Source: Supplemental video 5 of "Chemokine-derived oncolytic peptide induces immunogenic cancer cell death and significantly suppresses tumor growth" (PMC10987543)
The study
The authors work with CKS1, a 24-amino-acid peptide derived from the chemokine CXCL1 and first described as anti-angiogenic. They add it to cultured cancer and non-cancerous cells and to mouse tumours, and test whether and how it affects the cells.

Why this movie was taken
It is part of the live imaging of cancer cells after the peptide is added. The cells are 4T1 mouse mammary carcinoma cells, growing on a collagen-coated coverslip dish in serum-free medium. Green is calcein-AM, which labels the cytosol; blue is Hoechst 33342, which labels nuclei. The matching figure experiment used 100 µM CKS1; the legend of this movie does not repeat the dose. It is a single field, both colours overlaid, on an epifluorescence microscope. One frame was taken every 10 s, 300 frames; the clock at top left (min:s) gives the time after CKS1 was added, from 00:00 to 49:50. Scale bar 100 µm.

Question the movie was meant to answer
What happens to the shape of the cells and to the two dyes after CKS1 is added, when, and in how many of the cells?

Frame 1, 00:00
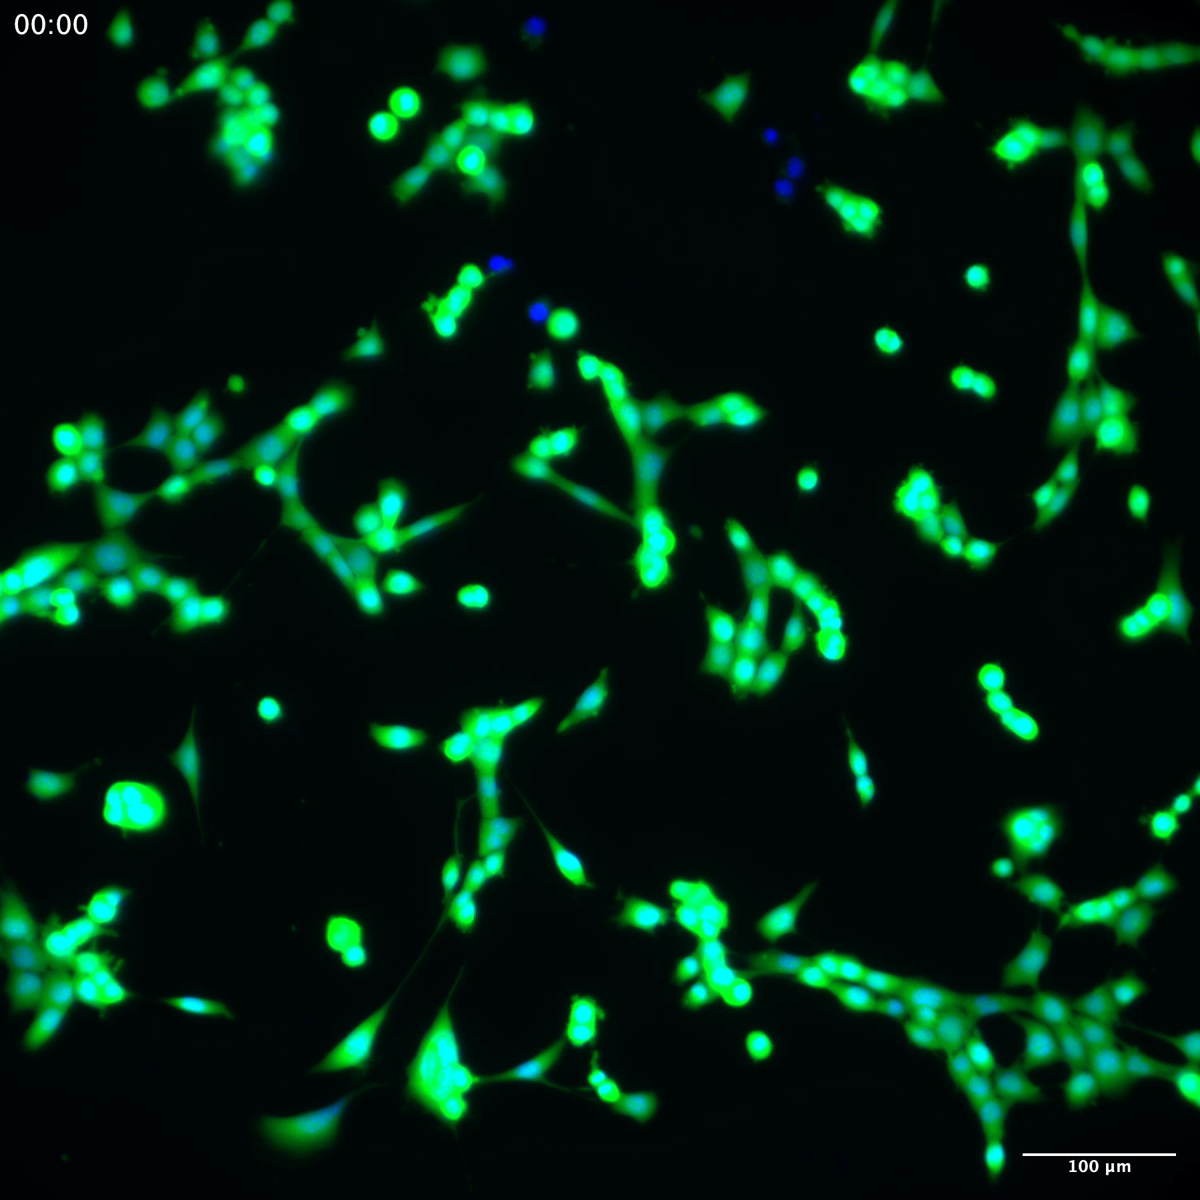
Nearly all of these 4T1 carcinoma cells are alive and sealed at the moment CKS1 is added. Esterases in a living cell cleave calcein-AM into charged calcein, which an intact plasma membrane holds in the cytosol, so calcein reports both enzyme activity and membrane integrity. Hoechst crosses membranes and binds DNA, so it marks nuclei whether or not the cell survives.

About 270 cells hold calcein around a stained nucleus. Many are spread or spindle-shaped on the collagen and joined in chains and branching cords. Some extend long, thin processes, which implies adhesion and a working cytoskeleton. Others are already rounded, singly or in clumps, and probably shine brighter because they are thicker; they may be loosely attached or dividing, so roundness alone cannot be blamed on the peptide. About six small, compact nuclei in the upper field have little or no calcein: these cells were probably dead beforehand and set the baseline. A few cells at the lower edge of the upper-left clump also hold little calcein over bright nuclei, so weak signal there is not yet a response.

The experiment asks whether CKS1 disturbs this state. Retraction or blebbing with calcein retained would point to altered adhesion or cortex, whereas abrupt calcein loss with Hoechst retained would suggest a breached membrane. Slow dimming shared by all cells could be bleaching.

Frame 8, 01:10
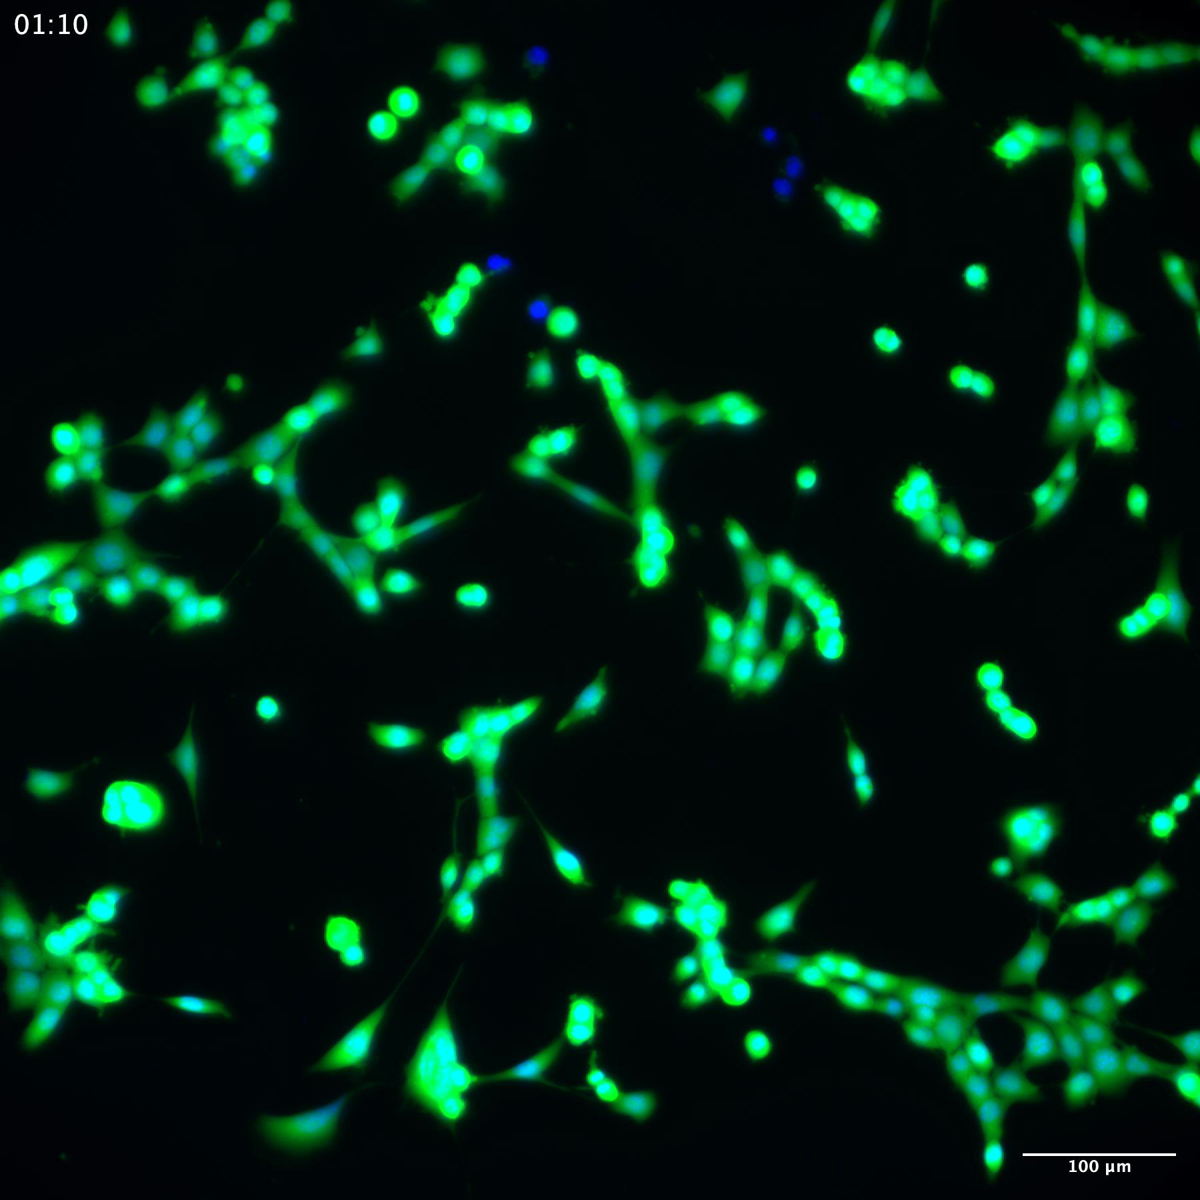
The 4T1 cells show no visible response in the first 70 seconds after CKS1 is added. Every cell that held calcein still holds it at about the same brightness, so their plasma membranes remain closed to a molecule of this size. The only calcein-negative nuclei are the same six or so present at the start, so no death has been added to the baseline.

Cell shape is also steady: the spindle cells keep their thin processes, the chains and cords stay joined, and the rounded cells and clumps keep their outlines, with no new blebs that can be resolved here.

This argues against immediate, detergent-like lysis of the whole population. It does not exclude a slower action: the peptide may still be mixing into the medium, binding or accumulating at the membrane, or starting signalling that neither dye reports.

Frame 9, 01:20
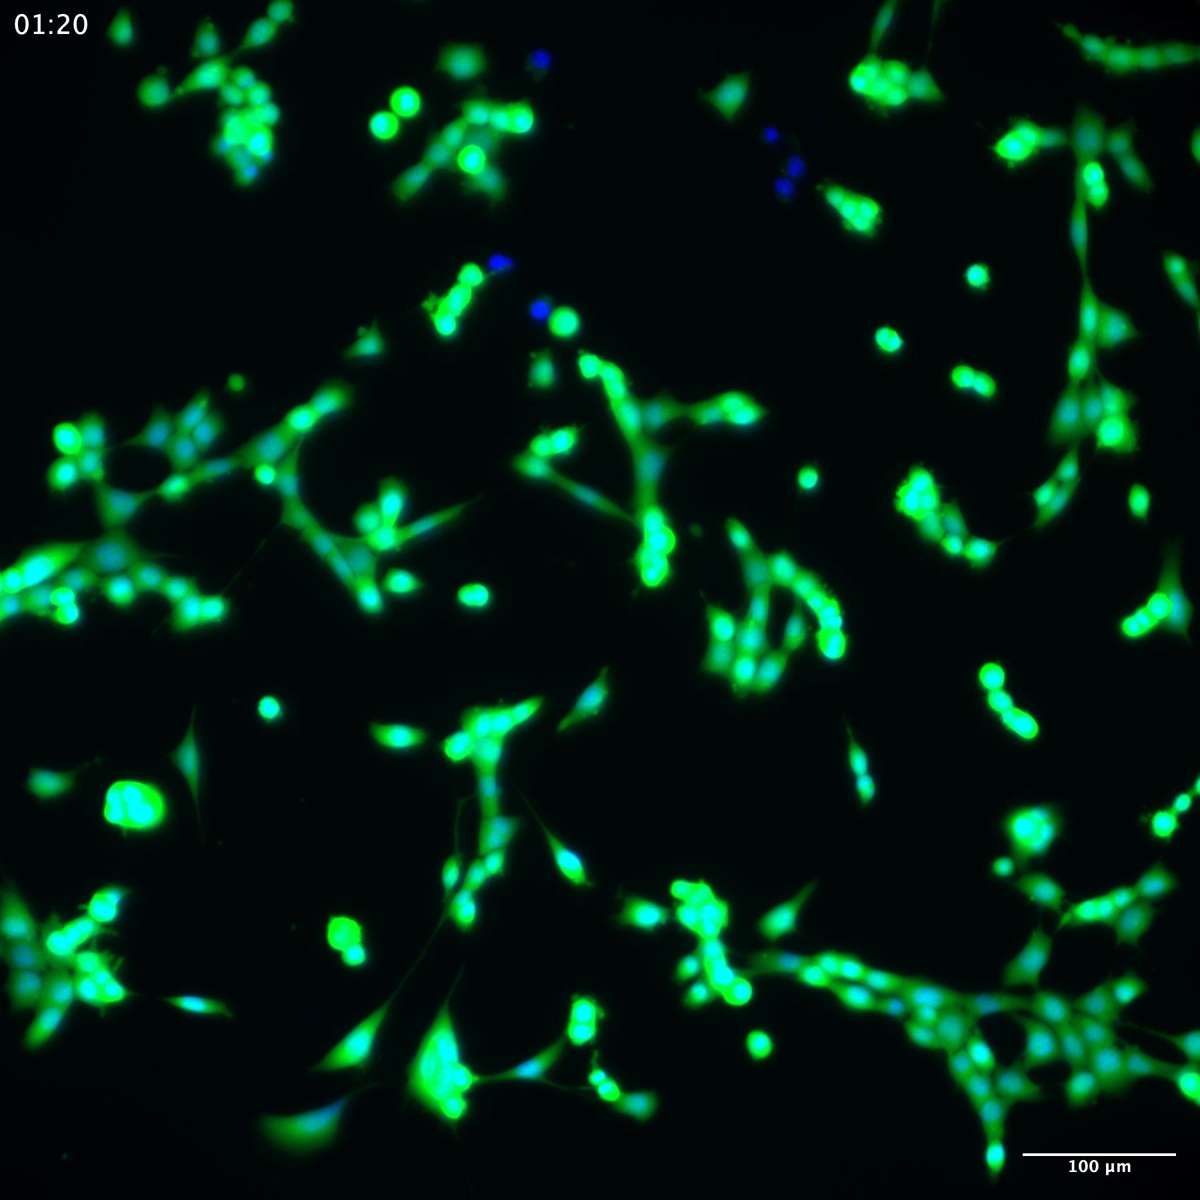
The 4T1 cells remain unchanged 80 seconds after CKS1 was added. No cell has lost calcein in these 10 seconds, so their membranes still hold back the dye, and the calcein-negative nuclei are the same six or so as at the start. The thin processes between neighbouring spindle cells remain extended, the chains stay joined and the rounded cells keep smooth or knobbly outlines as before. Adhesion to collagen and cortical tension therefore show no disturbance large enough to see.

All the cells are displaced together by a micrometre or two, a shift of the dish or stage rather than migration or contraction.

Ten seconds is short for crawling or spreading, but ample for a large membrane breach to empty a cell of calcein, so the steady signal mainly says that no such breach has happened yet. Peptide binding or early signalling could be under way unseen.

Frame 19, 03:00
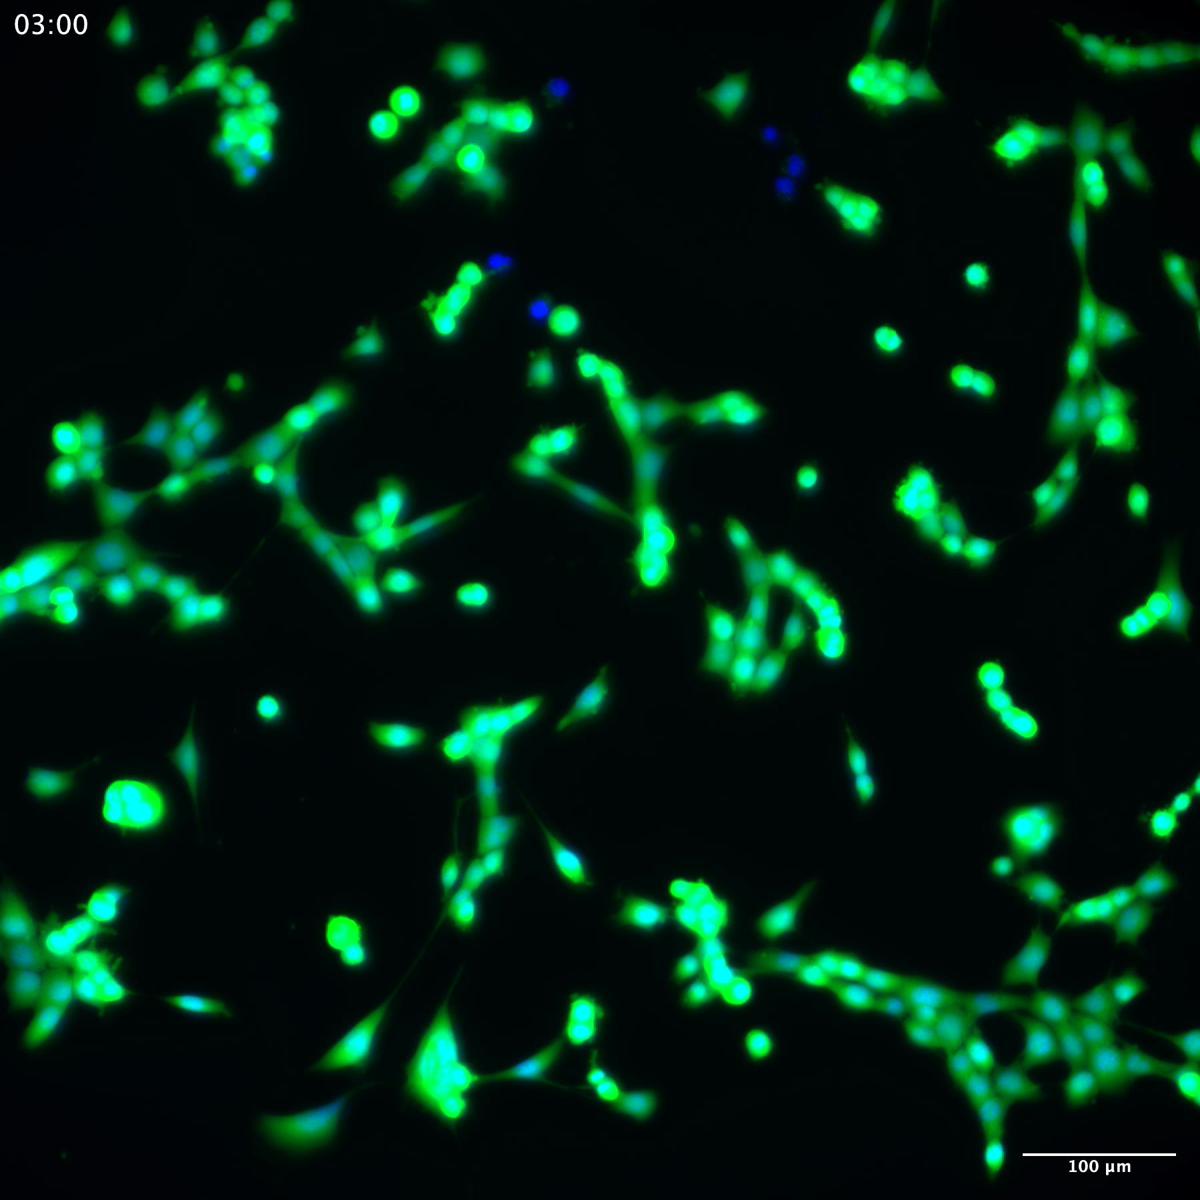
The living 4T1 cells still show no visible response three minutes after CKS1 was added. No further cell has lost its calcein, and brightness is about the same, so membranes remain sealed and there is no sign yet of a shared leak or strong bleaching. The spindle cells keep their fine processes, the cords stay joined and the rounded cells show no clear new swelling or blebs, so adhesion and cortical tension are holding at this resolution.

The one real movement belongs to a calcein-negative cell near the top of the field, whose nucleus drifts steadily by about 20 µm while its living neighbours stay put. A cell without detectable calcein is unlikely to crawl that far in 100 seconds; it is probably a detached corpse carried by slow flow in the medium, which fits the earlier reading that these cells were already dead. The other calcein-negative nuclei hardly move, so they are probably still stuck to the collagen. If CKS1 is acting, its early steps remain invisible to these dyes.

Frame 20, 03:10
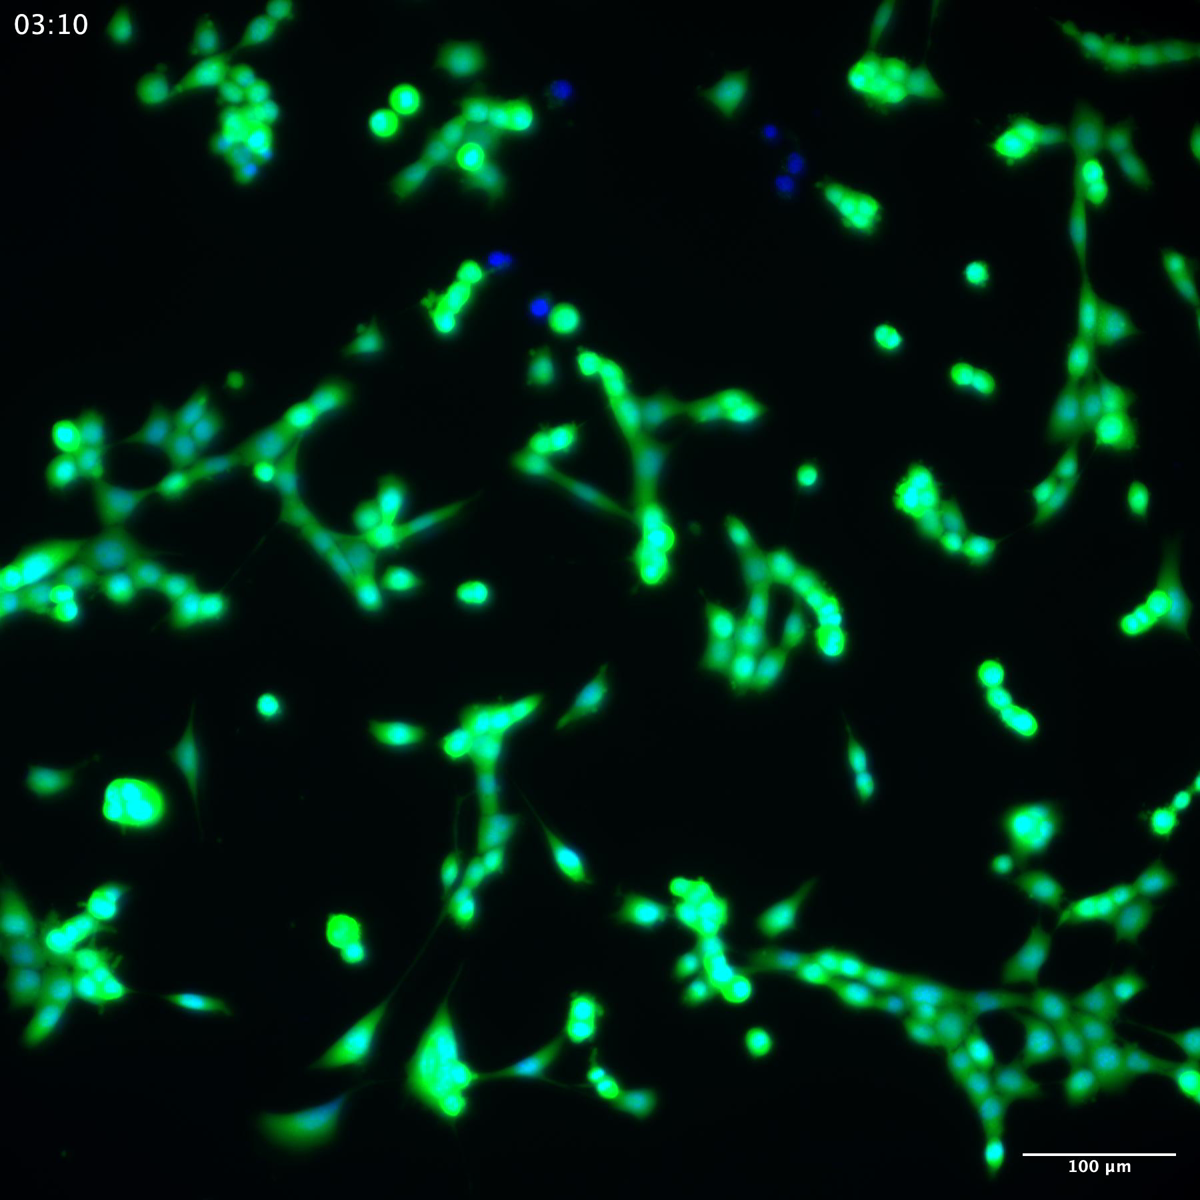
The living 4T1 cells remain unchanged at 3 min 10 s. None has lost its calcein in these 10 seconds, so their membranes still hold the dye in and no cell has joined the six or so calcein-negative ones. The spindle cells keep their hair-thin processes, including the long one running to the base of the central chain. Those processes need both adhesion at the tip and cytoskeletal support, so their persistence argues against any general retraction so far. The rounded cells and clumps keep the small surface knobs they already had, without visible swelling.

The loose calcein-negative nucleus near the top moves another 3 µm or so relative to its neighbours, about its earlier pace, which again suits a dead cell carried passively by the medium. All the other cells shift together by a micrometre or so, as a moving dish or stage would make them. CKS1 may be acting unseen, but neither dye shows it yet.

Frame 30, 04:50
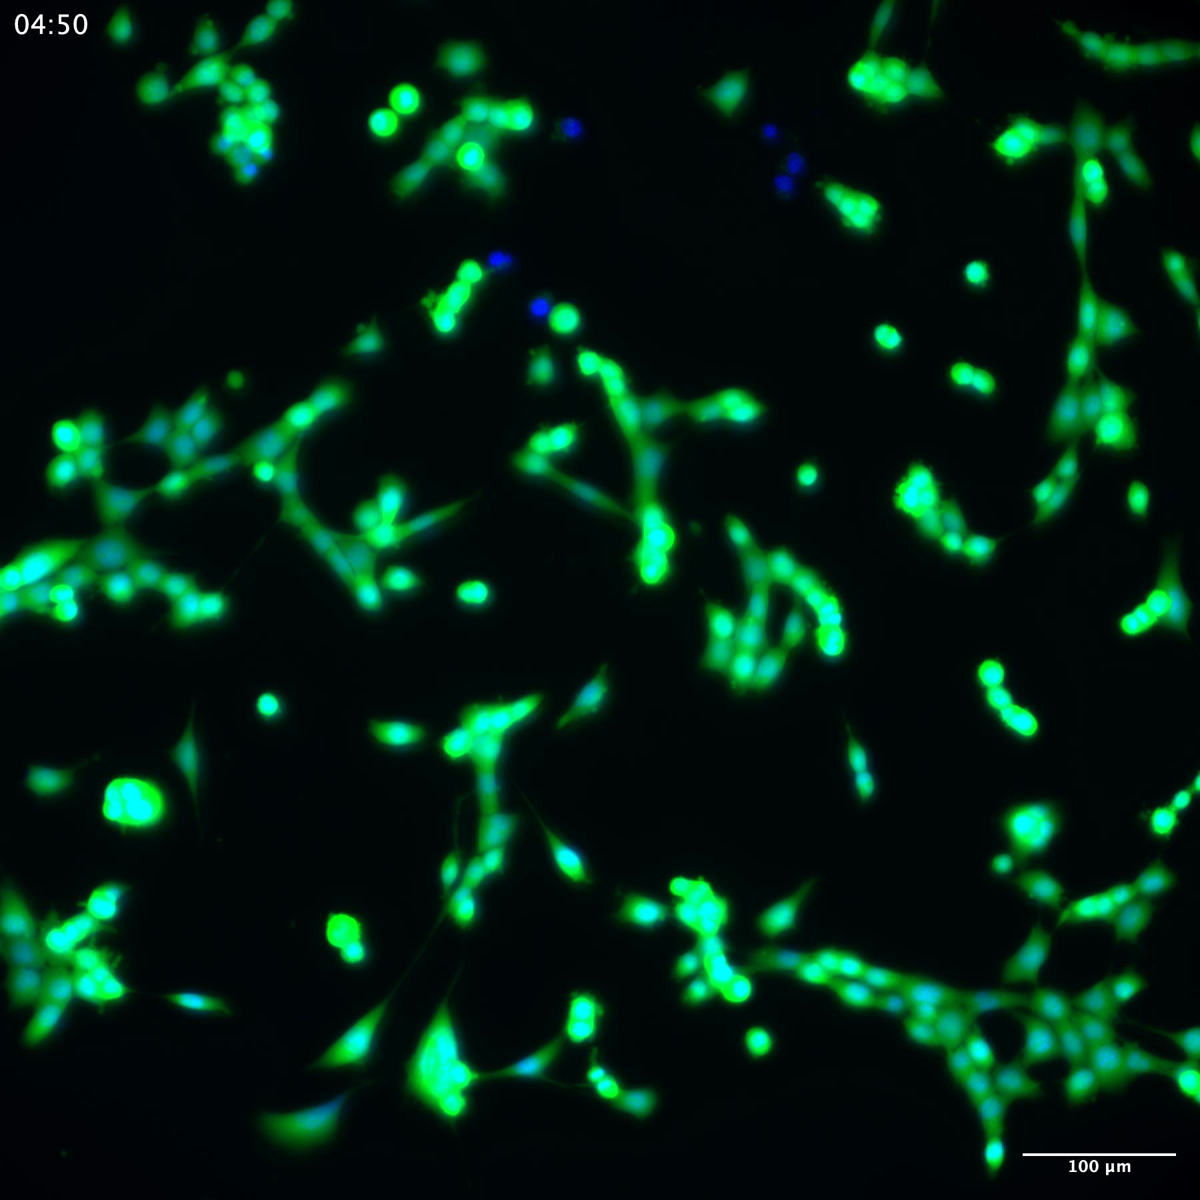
The living 4T1 cells still show no resolvable response almost five minutes after CKS1 was added. Every cell that held calcein keeps it at roughly the same brightness, so their membranes remain sealed and no new calcein-negative nucleus has joined the original six. The lack of a shared decline also means that neither bleaching nor a slow leak is yet large enough to detect by eye.

The spindle cells keep their fine processes, the cords stay joined and the rounded cells show no new blebs or swelling, so adhesion and cortical tension still look undisturbed. If the peptide is acting, it has not yet crossed a threshold that these dyes or cell outlines report.

The loose calcein-negative cell near the top travels another 25 µm or so past stationary living neighbours, at about its earlier pace. This continues to suit a dead cell carried by the medium, while the other calcein-negative nuclei stay in place.

